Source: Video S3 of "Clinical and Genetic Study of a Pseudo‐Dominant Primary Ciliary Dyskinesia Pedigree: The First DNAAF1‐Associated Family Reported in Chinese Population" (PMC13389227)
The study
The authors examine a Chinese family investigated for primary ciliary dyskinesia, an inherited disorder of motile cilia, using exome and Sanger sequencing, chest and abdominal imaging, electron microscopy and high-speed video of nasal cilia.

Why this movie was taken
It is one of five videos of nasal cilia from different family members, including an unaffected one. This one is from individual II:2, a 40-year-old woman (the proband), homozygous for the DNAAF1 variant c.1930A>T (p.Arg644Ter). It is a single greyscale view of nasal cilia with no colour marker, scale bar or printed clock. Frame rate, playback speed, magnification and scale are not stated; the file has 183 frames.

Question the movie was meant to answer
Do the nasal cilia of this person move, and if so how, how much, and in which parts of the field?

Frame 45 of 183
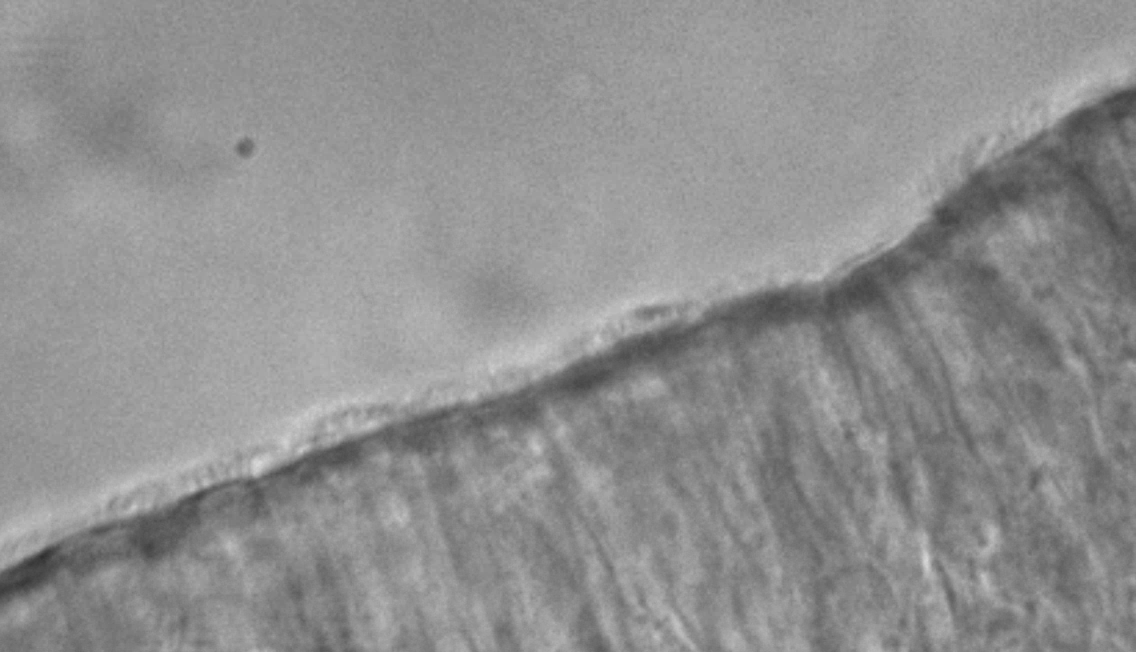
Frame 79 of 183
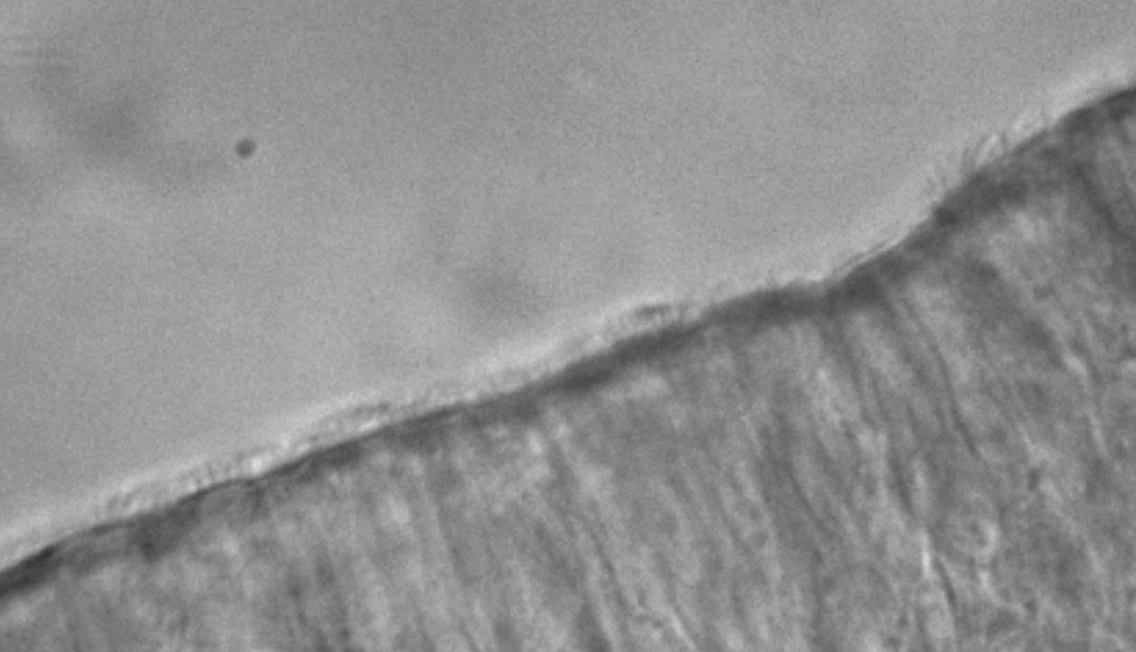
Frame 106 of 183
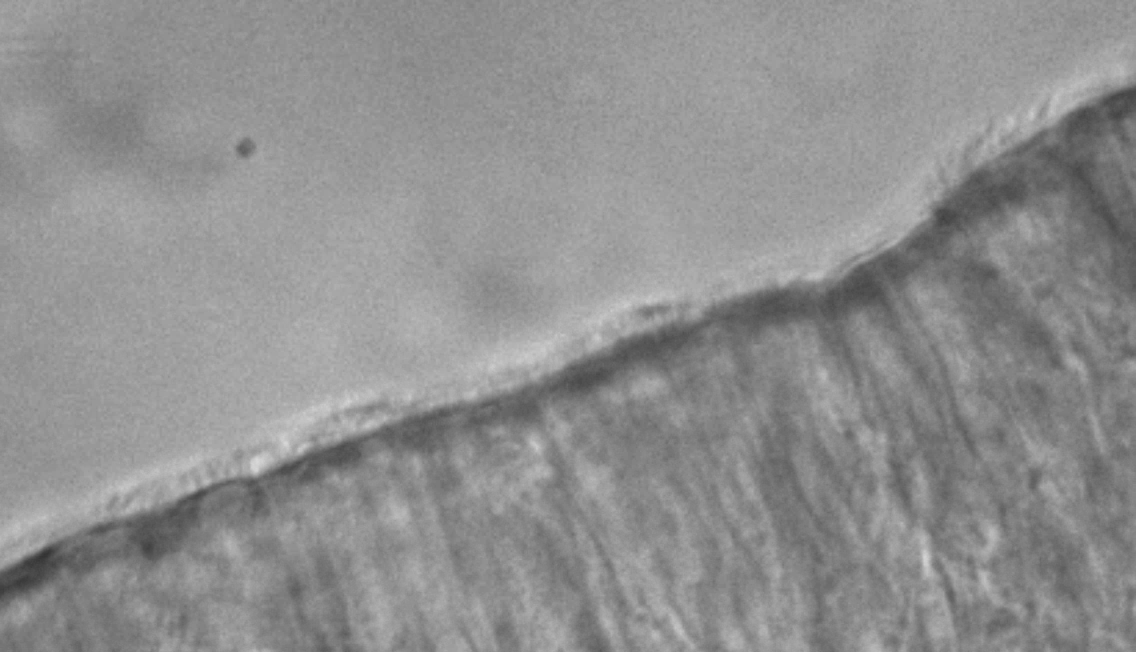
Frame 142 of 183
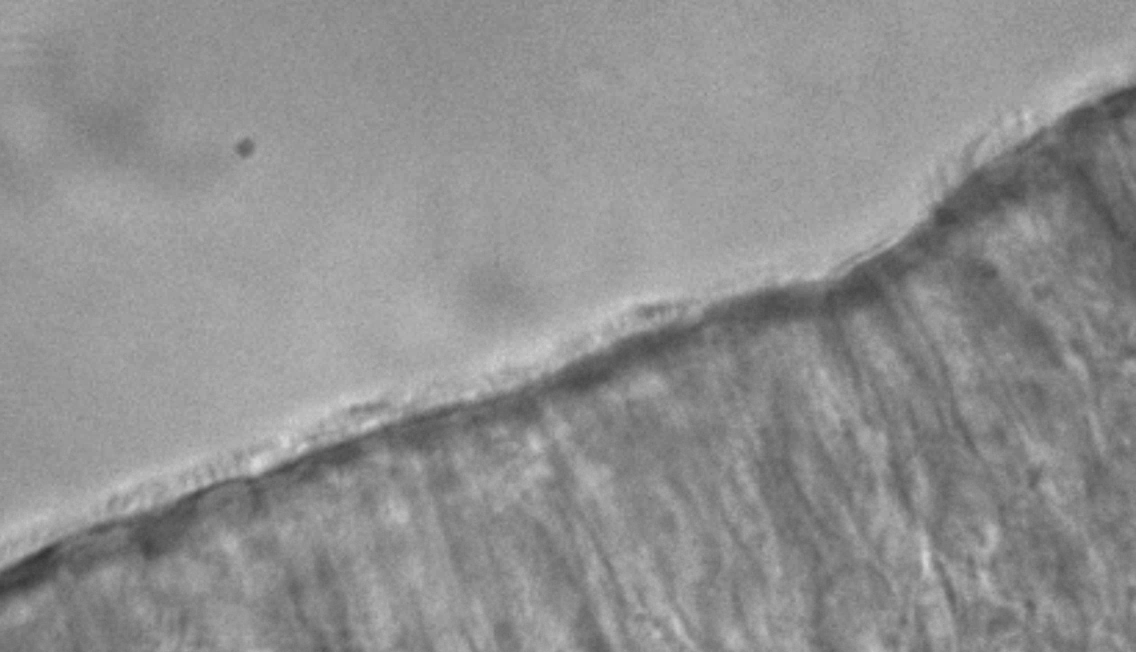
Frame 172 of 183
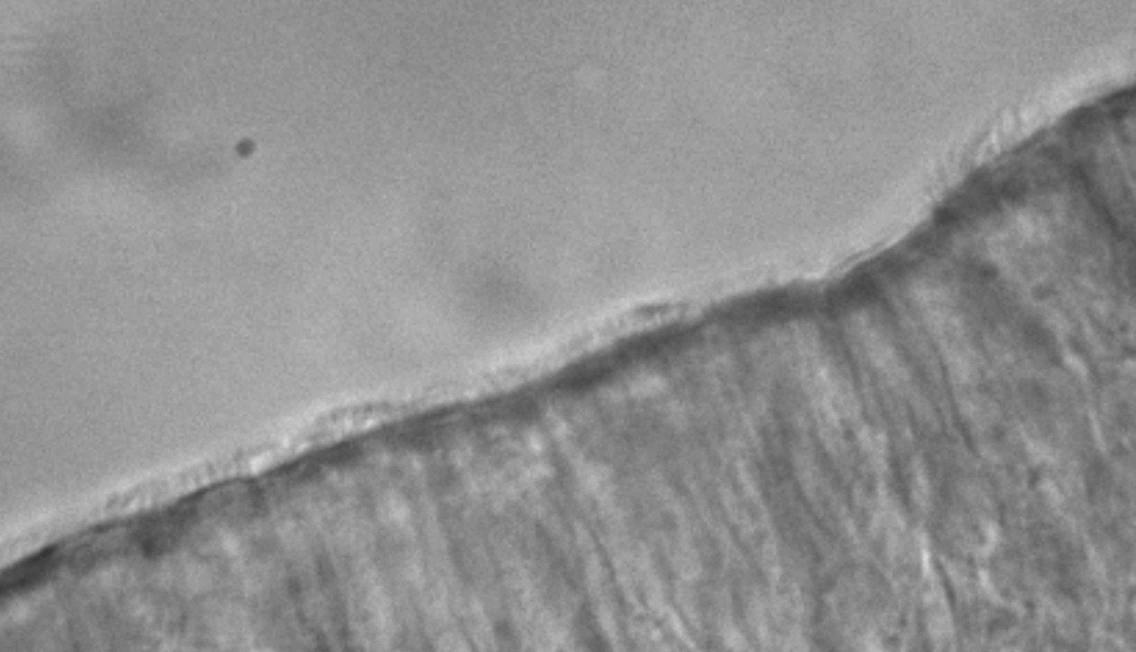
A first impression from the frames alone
A self-contained ciliary wave persists at very small bend amplitude. The kymograph shows repeated streaks about 12 frames apart above an unmoving apical band, and the notes describe an ordered phase difference across the patch that stops at its edges. In healthy airway, metachronal order is usually attributed to coupling between strongly beating cilia. Here order survives although the bends are shallow and neighbouring fringe is still. In cells expected to be short of dynein arms, this suggests that rhythm and coupling can outlast full stroke amplitude. One ambiguity needs settling: a lag of 'most of a cycle' equals a small lead in the opposite direction unless phase changes smoothly through the middle of the patch.

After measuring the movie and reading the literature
One small ciliary patch beats as a wave
In a woman whose airway cilia lack most of their motors, about a fifth of the filmed edge still moves in isolated patches; in one of the two strong patches the cilia beat in an orderly travelling wave, but the other strong patch, the one named by the first reader, is disordered.

Tests that failed or cannot be run come first. The slope patch named in the finding does not carry an ordered wave. Stroke angle could not be measured, so 'very small amplitude' is unproven. Dynein staining, a known frame rate and cell borders, which the mechanism needs, are missing.

What is seen is still worth having. Most of this proband's ciliary fringe is still. Beating rises above background over about 18.5% of the edge, mainly in two sharply limited patches roughly 100 pixels long, plus two weak segments. The apical surface below does not move. If the fringe is of normal ciliary height, a patch is one to a few cells wide; that is inference.

In one of the two strong patches, the left one crossed by the supplied kymograph, the cilia share a rhythm of about 12.4 frames and phase advances smoothly along the surface, by 0.40 cycle over 60 pixels. The gradient recurs in three of three height bands and three of three time blocks, each above its time-shifted null. This settles the reader's ambiguity for that patch: a continuous gradient, right end leading. It is imperfect. Near frames 75-110 segments slip, and one end completes almost two more cycles than the other.

The slope patch moves as vigorously but is multi-modal, and coherence is nearly gone by 20 pixels in each of three sub-windows. Weak signal is not the reason: the left-patch signal, diluted fourfold in still fringe, was recovered with the correct lag. So 'order outlasts amplitude' holds for one patch of two at best.

The brother, of the same genotype, has one coherent window of five, but its lag is shallow and it lies only modestly above its null (0.66 against 0.48). The sons' films show no clear rhythm, though duplicate frames weaken that. The husband's film gives low coherence by the same statistic, so no comparison with healthy tissue is claimed. A moving edge or strand over the left patch remains possible.

The paper says only 'minimal residual movements' for both siblings; Figures 1 and 2 contain no motility data. Local synchrony with patchy frequency is known from healthy zebrafish nose, and residual motion from other assembly-factor defects. What remains as new is narrow: one isolated patch in one DNAAF1 patient keeps a phase gradient among still neighbours. Its cause, and whether patches are single cells, are untested.

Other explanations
1. A moving dark edge, mucus strand or debris driven by a few active cilia, giving an apparent gradient: about 0.15. For: a dark streak above the left fringe shifts as a unit, and phase also advances with height, so part of the gradient may be a tilted front. Against: the along-surface lag repeats at three heights including near the base; motion begins just above the apical line. Not excluded without single-cilium resolution.
2. Two blocks or two cells rather than one wave: about 0.08 for no gradient. Against: smooth lag with distance. For: segments slip relative to each other, so two weakly coupled cells remain possible.
3. Drift, flicker or compression: below 0.02.
4. Different family member filmed: about 0.05; the paper's wording for II:2 fits this file, but II:2 and II:3 are described alike, so their films could be exchanged.

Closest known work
Nearest: PMC9940908 (opened, passages): healthy zebrafish nose cilia synchronise only locally, frequency is patchy, one cell's cilia share a frequency, and metachronal waves coexist with this. Same: local order, differing patch frequencies. Left as new: one such patch among immotile neighbours in human DNAAF1 disease.
PMC4528573 (abstract only, not opened): Volvox waves interrupted by phase defects; same kind of slip, healthy alga.
PMC7909641 (opened, passages): one DNAAF7 patient with minimal residual motility among nine assembly-factor patients; no phase analysis.
PMC12347484 (opened, passages): CFAP300 loss, almost immotile cilia with minimal residual movement; no phase analysis.
PMC3562218 (opened, passages): partly maintained beating in PCD scored by percentage of beating edges; no phase map in the passages read.
PMC8471803 (opened, passages): review, says coordination methods had not been systematically confronted with PCD cohorts.
PMC4168999 (opened, passages): HEATR2 loss, cilia form but do not move.

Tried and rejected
Slope patch as the site of the wave: rejected, including in 3 sub-windows and against an injected positive control. One shared 12-frame period: rejected. Flow displacement as an amplitude measure: discarded, tissue gave 1.84 px rms against 3.25 px in the left patch and 3.64 in the husband; it did not show a smaller displacement than the husband. Patient-versus-healthy coherence: not usable, husband only 0.10-0.35. Clear wave in II:3: narrowed to one nearly in-phase segment. Reversion or read-through in PCD: one search, nothing matching this picture in the listed openings.

